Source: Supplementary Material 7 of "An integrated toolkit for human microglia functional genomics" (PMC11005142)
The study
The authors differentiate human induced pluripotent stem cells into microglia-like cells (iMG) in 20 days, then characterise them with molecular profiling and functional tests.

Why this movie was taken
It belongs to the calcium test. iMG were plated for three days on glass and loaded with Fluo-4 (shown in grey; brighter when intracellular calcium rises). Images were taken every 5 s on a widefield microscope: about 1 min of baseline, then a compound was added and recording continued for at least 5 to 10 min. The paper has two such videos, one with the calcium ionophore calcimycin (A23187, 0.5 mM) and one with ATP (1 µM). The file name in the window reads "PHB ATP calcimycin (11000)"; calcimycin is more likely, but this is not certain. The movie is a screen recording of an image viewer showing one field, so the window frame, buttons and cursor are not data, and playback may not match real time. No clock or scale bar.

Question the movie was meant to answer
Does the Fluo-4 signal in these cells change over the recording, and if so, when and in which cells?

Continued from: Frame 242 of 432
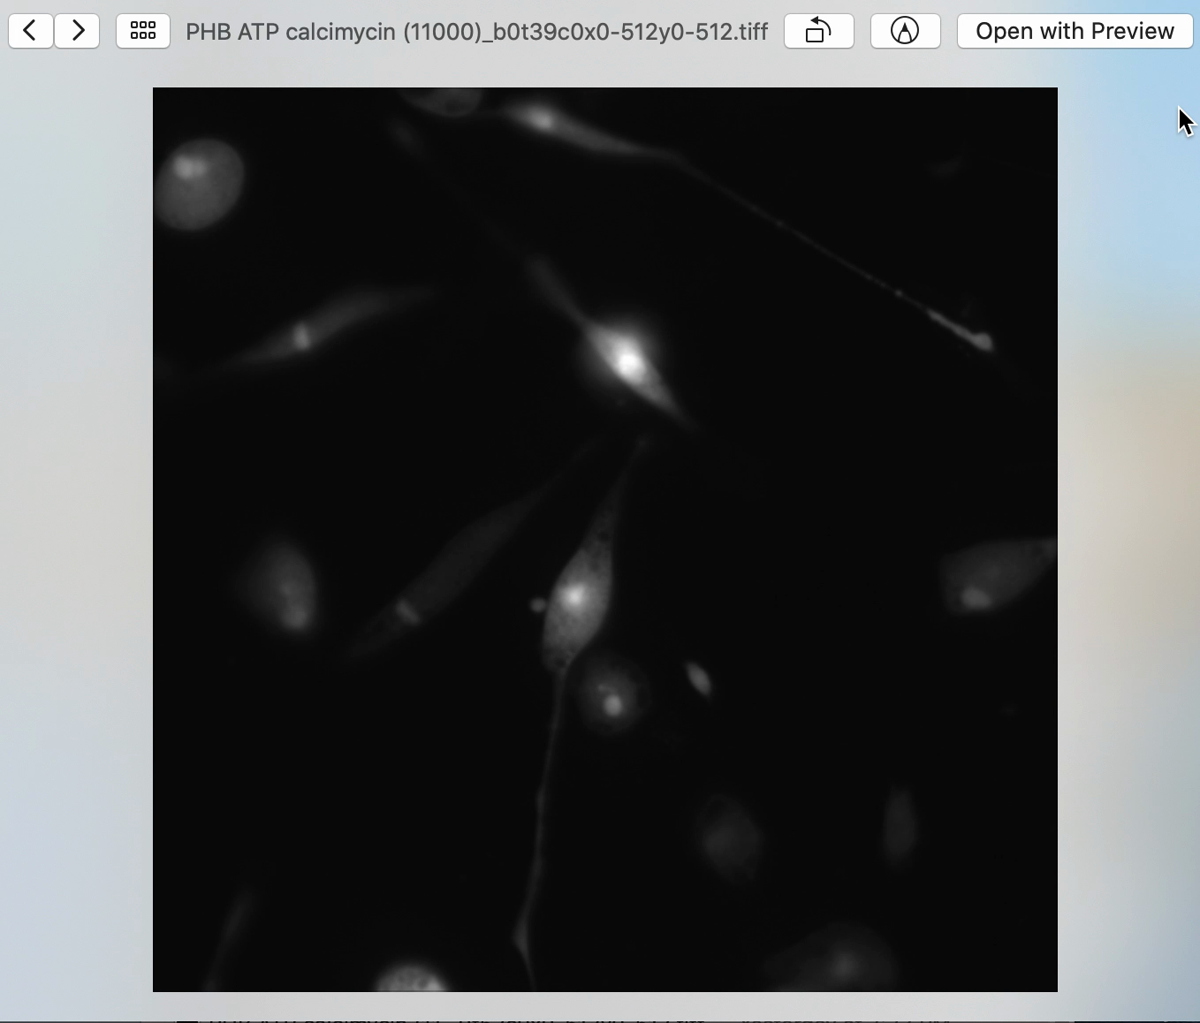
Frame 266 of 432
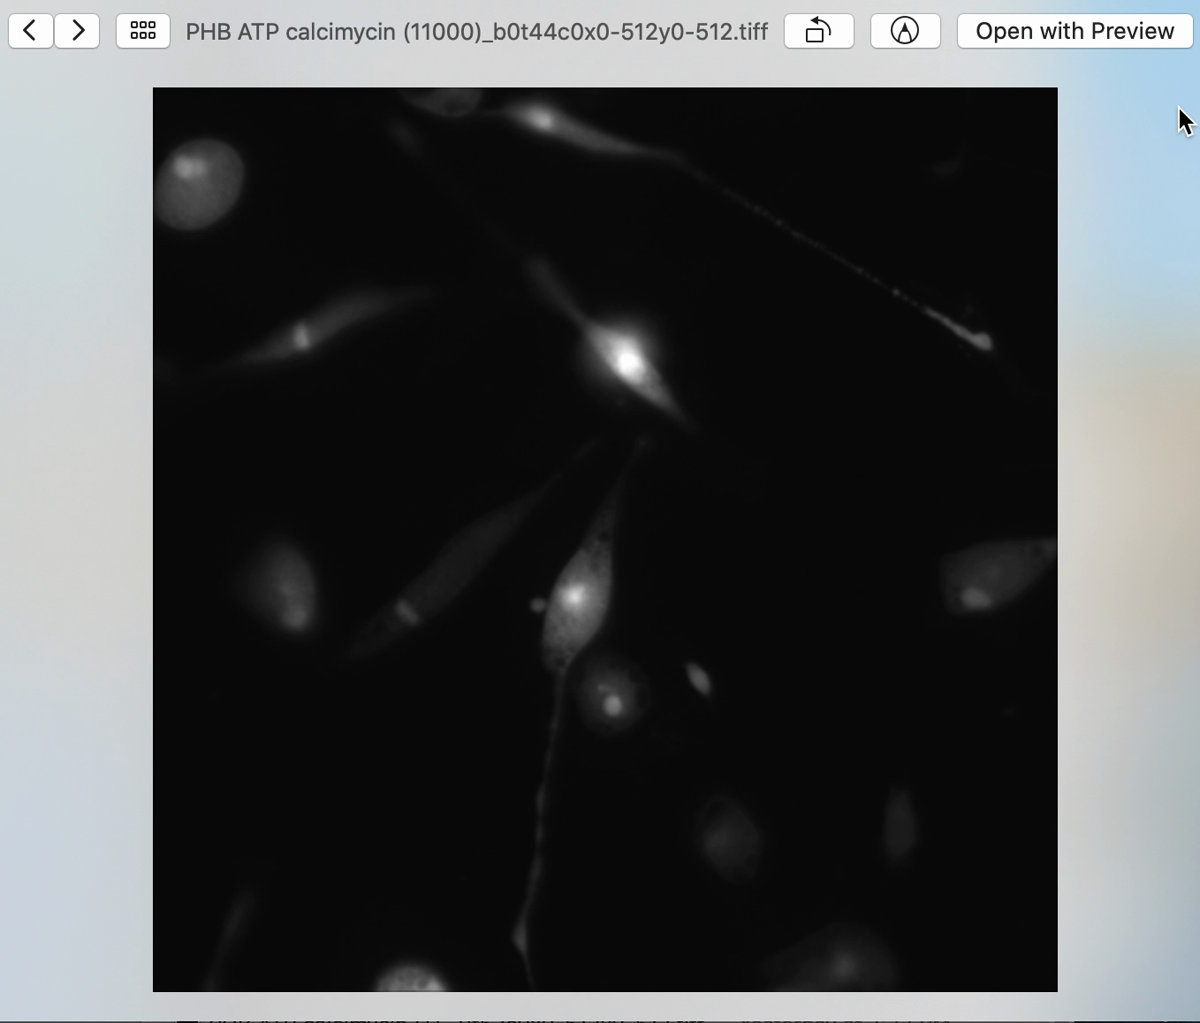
Both long processes bead more strongly while calcium goes on rising. From t39 to t44, about 195 to 220 s at the stated interval, the upper cell's process becomes a nearly complete row of small beads. The lower process of the long-process cell forms several spindle-shaped swellings joined by thinner stretches, with little change in its mean signal. Cytoplasm is therefore still being redistributed along an intact tube, not added or lost.

Fluo-4 gains about 13% in the upper-left spindle and upper spindle cells, 11% in the dim spindle cell, and 5% in the upper-centre and long-process cells. The upper-left spindle cell had almost stalled and now climbs a second time, as if its pumps or buffers were failing under a load that persists.

Progressive beading after a clear calcium rise fits calcium-driven loss of cytoskeletal support, although the order of events does not prove it. The thick cell bodies keep their outlines, as expected if thin tubes are the least stable shape.

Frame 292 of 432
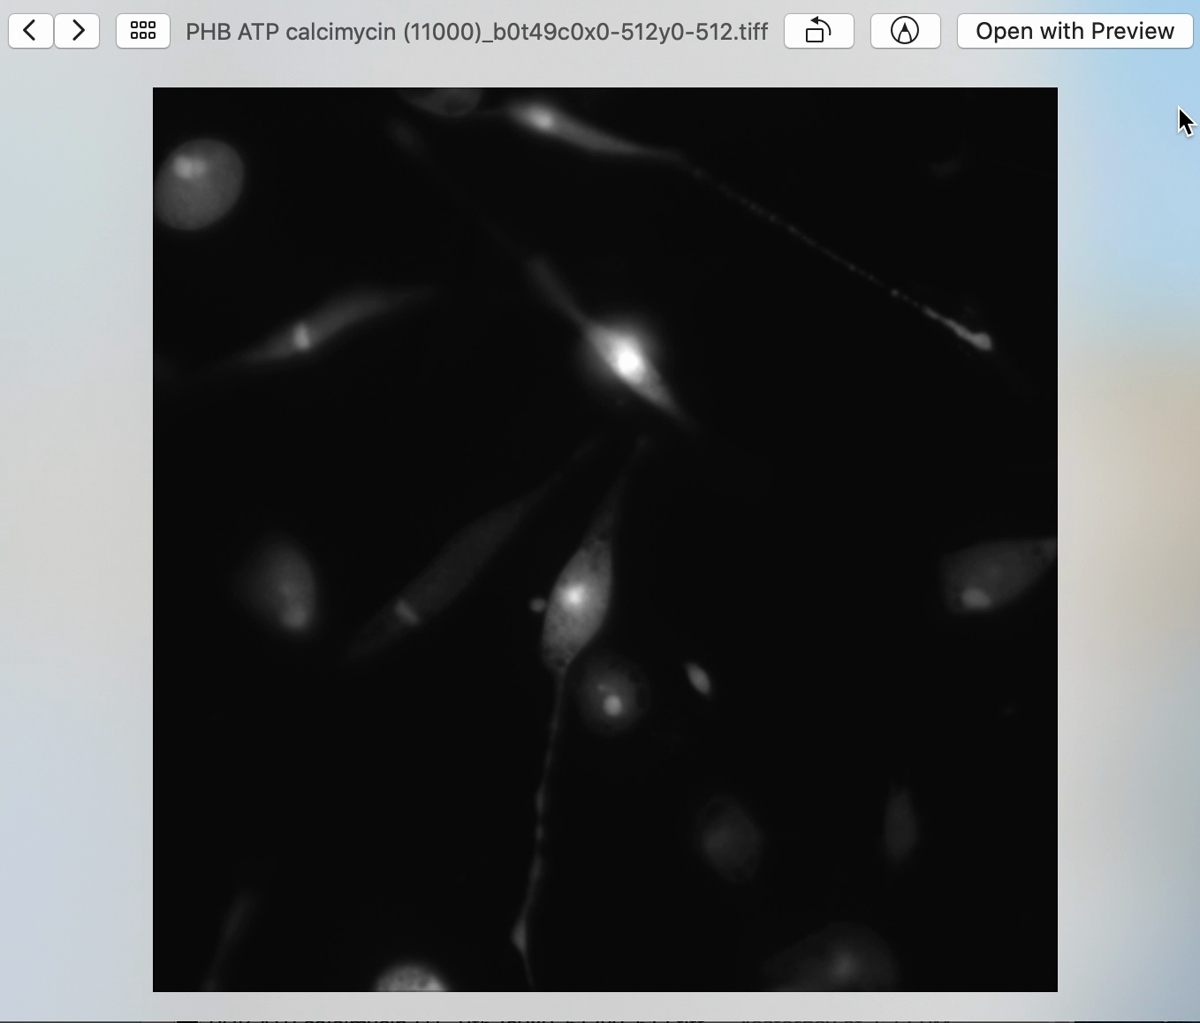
The lower process of the long-process cell is now clearly beaded, and calcium is still rising in the cell bodies. From t44 to t49, about 220 to 245 s at the stated interval, the swellings along it fill out and the thin stretches between them narrow, while the swelling near its end brightens. The upper cell's beads change little more, as though that process had already divided its cytoplasm.

Fluo-4 gains about 14% in the upper-left spindle cell, 6 to 7% in the upper spindle and dim spindle cells, and about 5% in the long-process and upper-centre cells. The rise has slowed in most cells without turning down, so removal is coming closer to matching entry at a much higher level. The dye itself also responds less as it fills with calcium, which would flatten the curve.

No cell has cleared its load in more than two and a half minutes. That persistence favours a continuing membrane leak such as calcimycin over a desensitising receptor response to ATP.

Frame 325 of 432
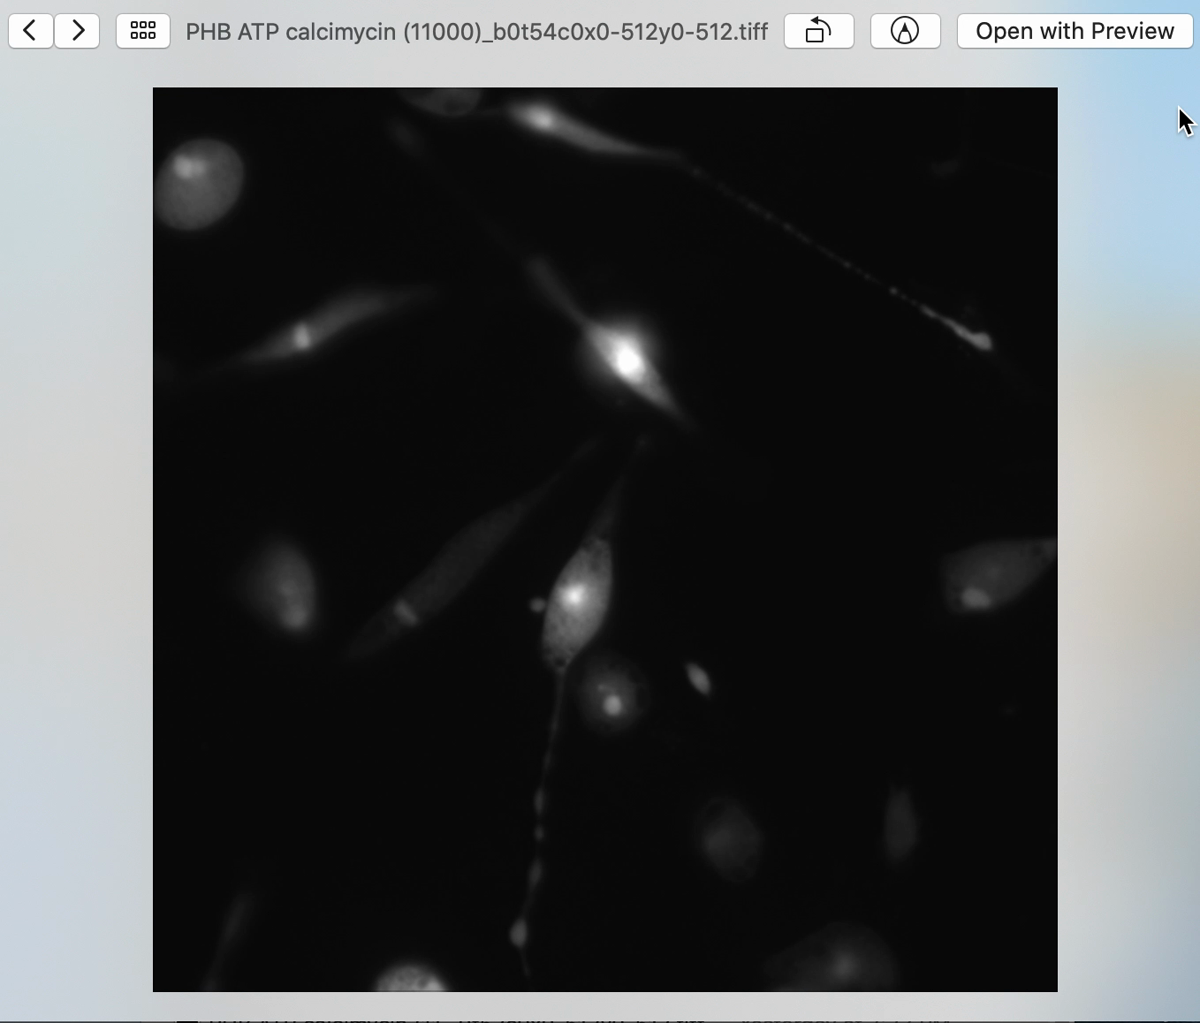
The beads on the long-process cell's lower process are rounding off and separating while its soma keeps gaining calcium. From t49 to t54, about 245 to 270 s at the stated interval, swellings already present turn from spindle-shaped to nearly spherical, the necks between them thin, and the terminal swelling rounds up. The soma also meets its dimmer upper process at a sharper shoulder, and dark vacuole-like spots stand out there.

A thin membrane tube that loses its internal support tends to pull cytoplasm into spheres, because that lowers surface tension energy. The sequence from strand to spindles to spheres fits failing microtubules or cortical actin, with calcium-activated proteases a probable trigger. Osmotic swelling or light damage remains possible.

Fluo-4 rises another 9% in the upper-left spindle cell and about 4 to 6% in the upper spindle, long-process and upper-centre cells. The upper cell's process keeps its smaller beads, so this shape change accompanies a calcium load shared across the field and is not confined to one cell.

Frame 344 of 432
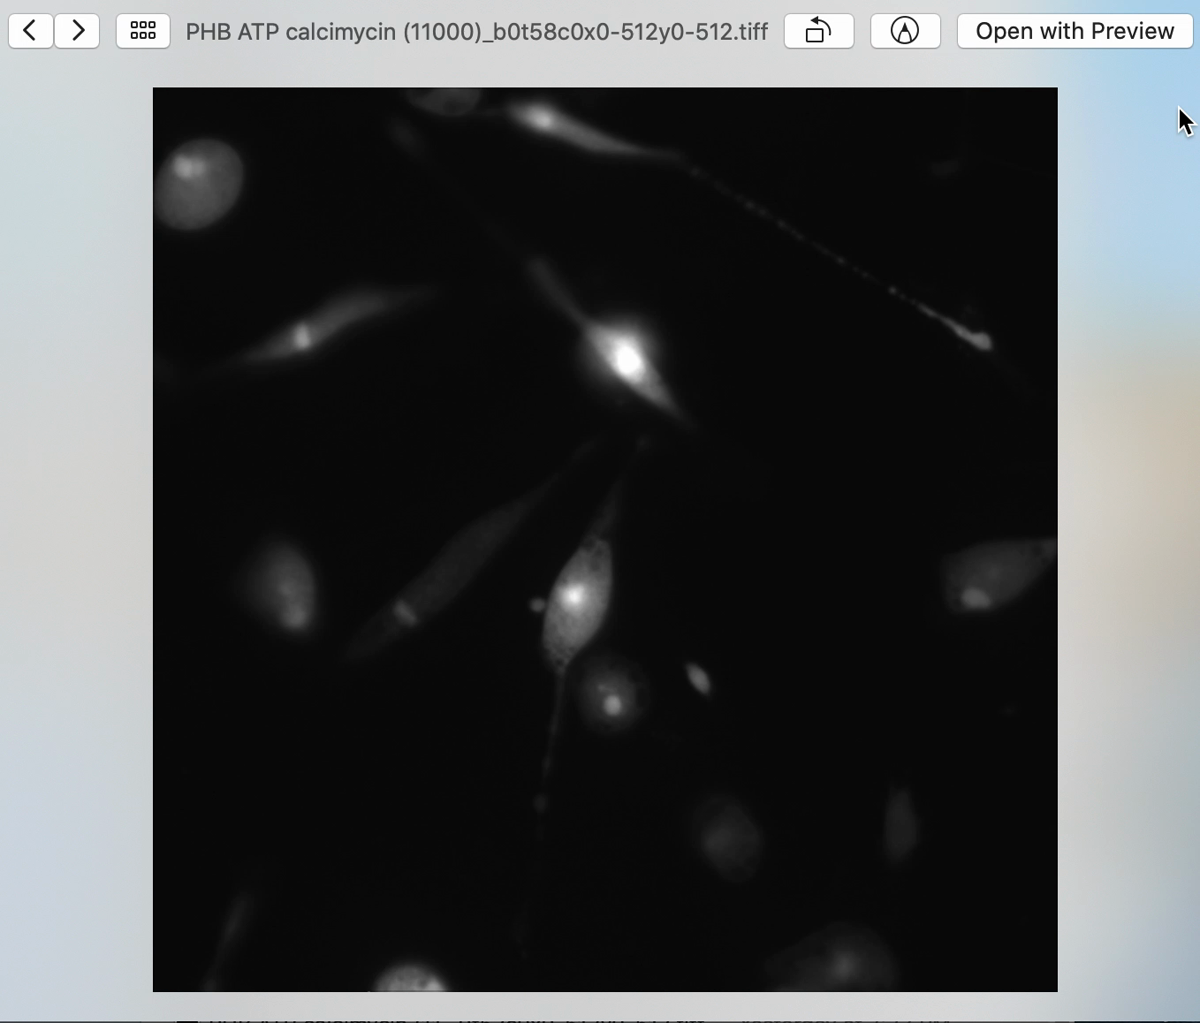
The long-process cell is losing Fluo-4 from its beaded lower process while its soma keeps its own and still brightens slightly. From t54 to t58, about 270 to 290 s at the stated interval, the terminal swelling drops to less than half its signal between two successive images, with the beads nearest the tip dimmer than those nearer the soma. A second step then nearly erases the outer beads, leaving a faint strand and one weak bead closer to the cell body.

The beads fade in place instead of moving toward the soma, which argues against retraction. Probably the membrane ruptured near the tip and dye escaped, with narrow necks or resealing protecting the soma. Falling calcium alone is unlikely, because the beads end dimmer than the resting process was. The process lifting out of focus remains possible, though the beads do not clearly blur.

Other cells gain another 3 to 7%, and the upper cell's process keeps its beads and its signal. The loss is therefore local damage set against a calcium load that persists across the field.

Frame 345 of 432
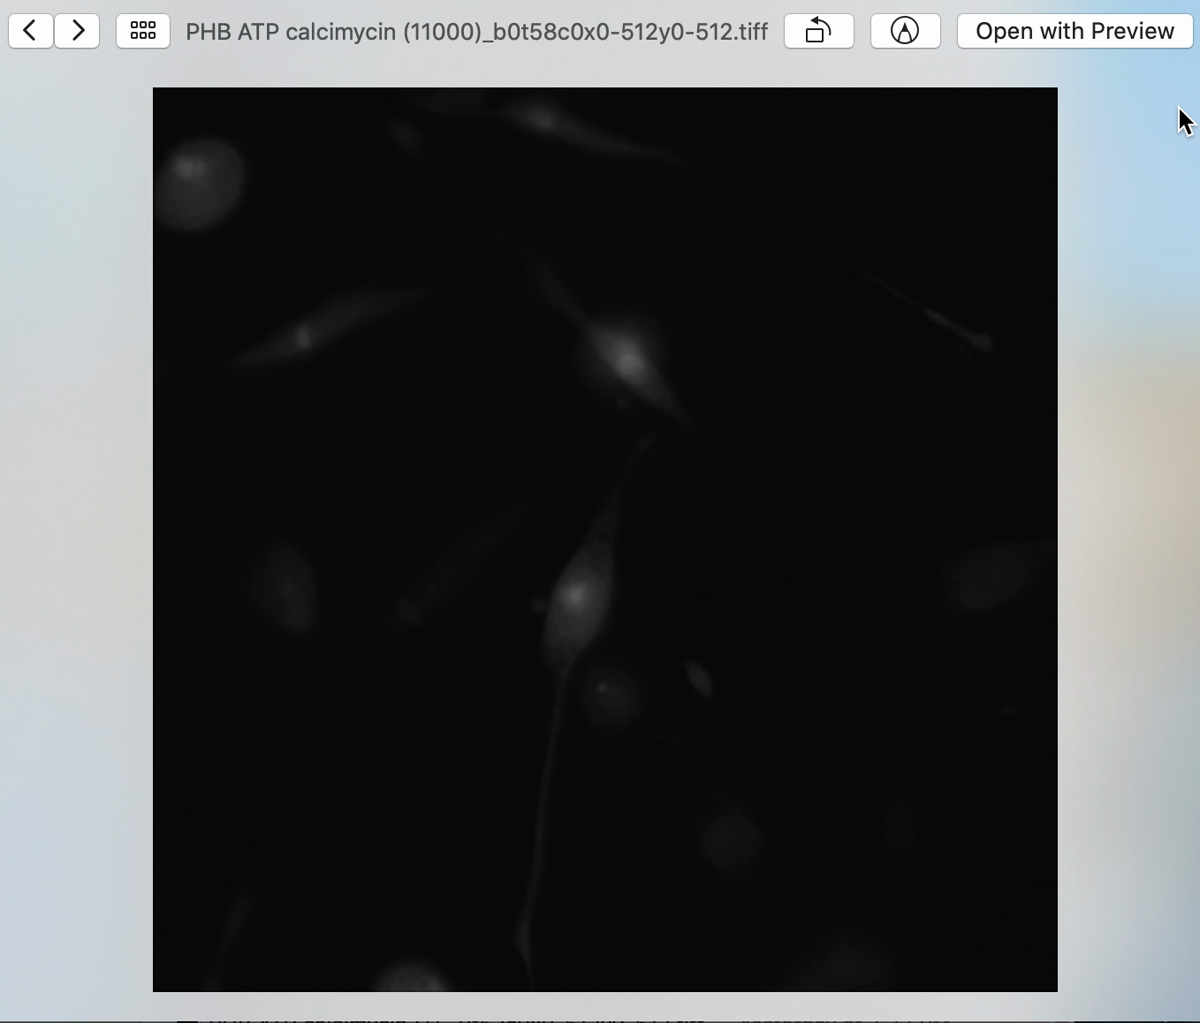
The microglia have not suddenly cleared their calcium: this is an early image shown again, under a title still reading t58. Between adjacent frames every cell dims while the long-process cell regains its smooth lower process, terminal swelling and gradual soma taper. Pumps might lower calcium, but a beaded, faded process cannot rebuild instantly.

Set against this early image, Fluo-4 at t58 is about two to six times brighter in the cell bodies. The upper-centre, left rounded, dim spindle and right-hand cells gain about three- to sixfold, the long-process soma roughly threefold, and the rounded corner cell only about twofold. The uneven rise, with loss of signal from one process and almost no change in the background, argues against a simple exposure or display change.

The side-by-side view confirms what the gradual steps had built up: a broad, sustained rise in unconnected cells, best explained by calcimycin loading, with ATP less likely because nothing had turned back down. The rounded neighbour of the long-process cell lacks its bright central spot here, so that spot belongs to the response.

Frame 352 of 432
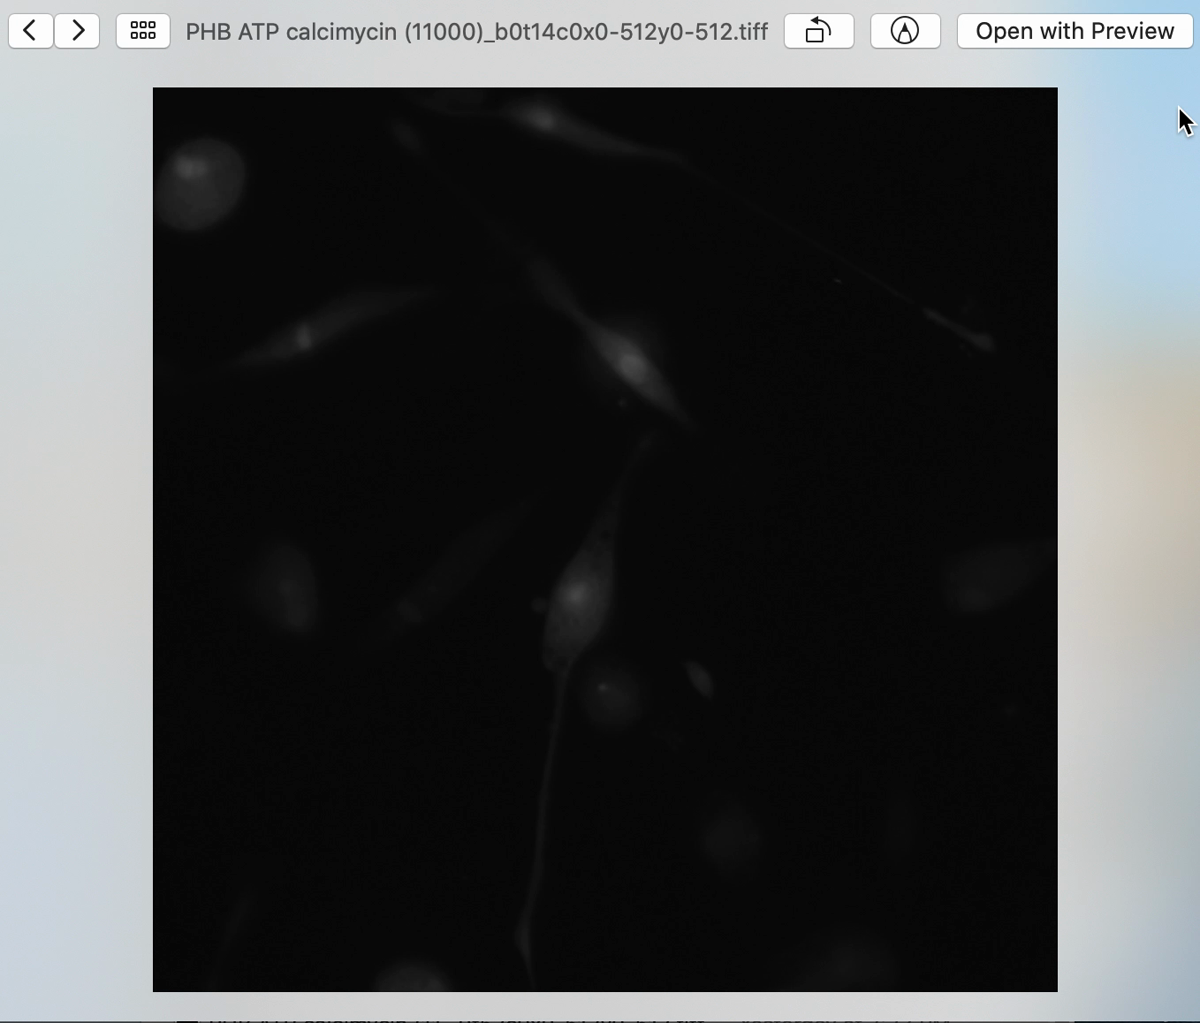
The microglia are shown at two early moments, both before the main calcium rise. The title now reads t14, about 70 s into the recording, so no cell repaired its process or cleared its calcium. At t14 most cell bodies are still near their opening Fluo-4 level, while the upper-centre cell is about a fifth above it and the rounded cell at the lower edge about half above it. The broad rise seen by t58 therefore belongs almost entirely to the time after 70 s, just past the nominal minute of baseline, which suits a compound added at about 60 s.

In the last step the upper-centre cell loses most of its halo and gains sharper edges, and the small early excess in the long-process cell goes too. This picture matches the opening image, so it is probably t0 under a title that has not updated. The halo was thus gained during baseline. Because its neighbours stayed in place and in focus, that cell body probably rounded or thickened, with perhaps a small calcium rise.

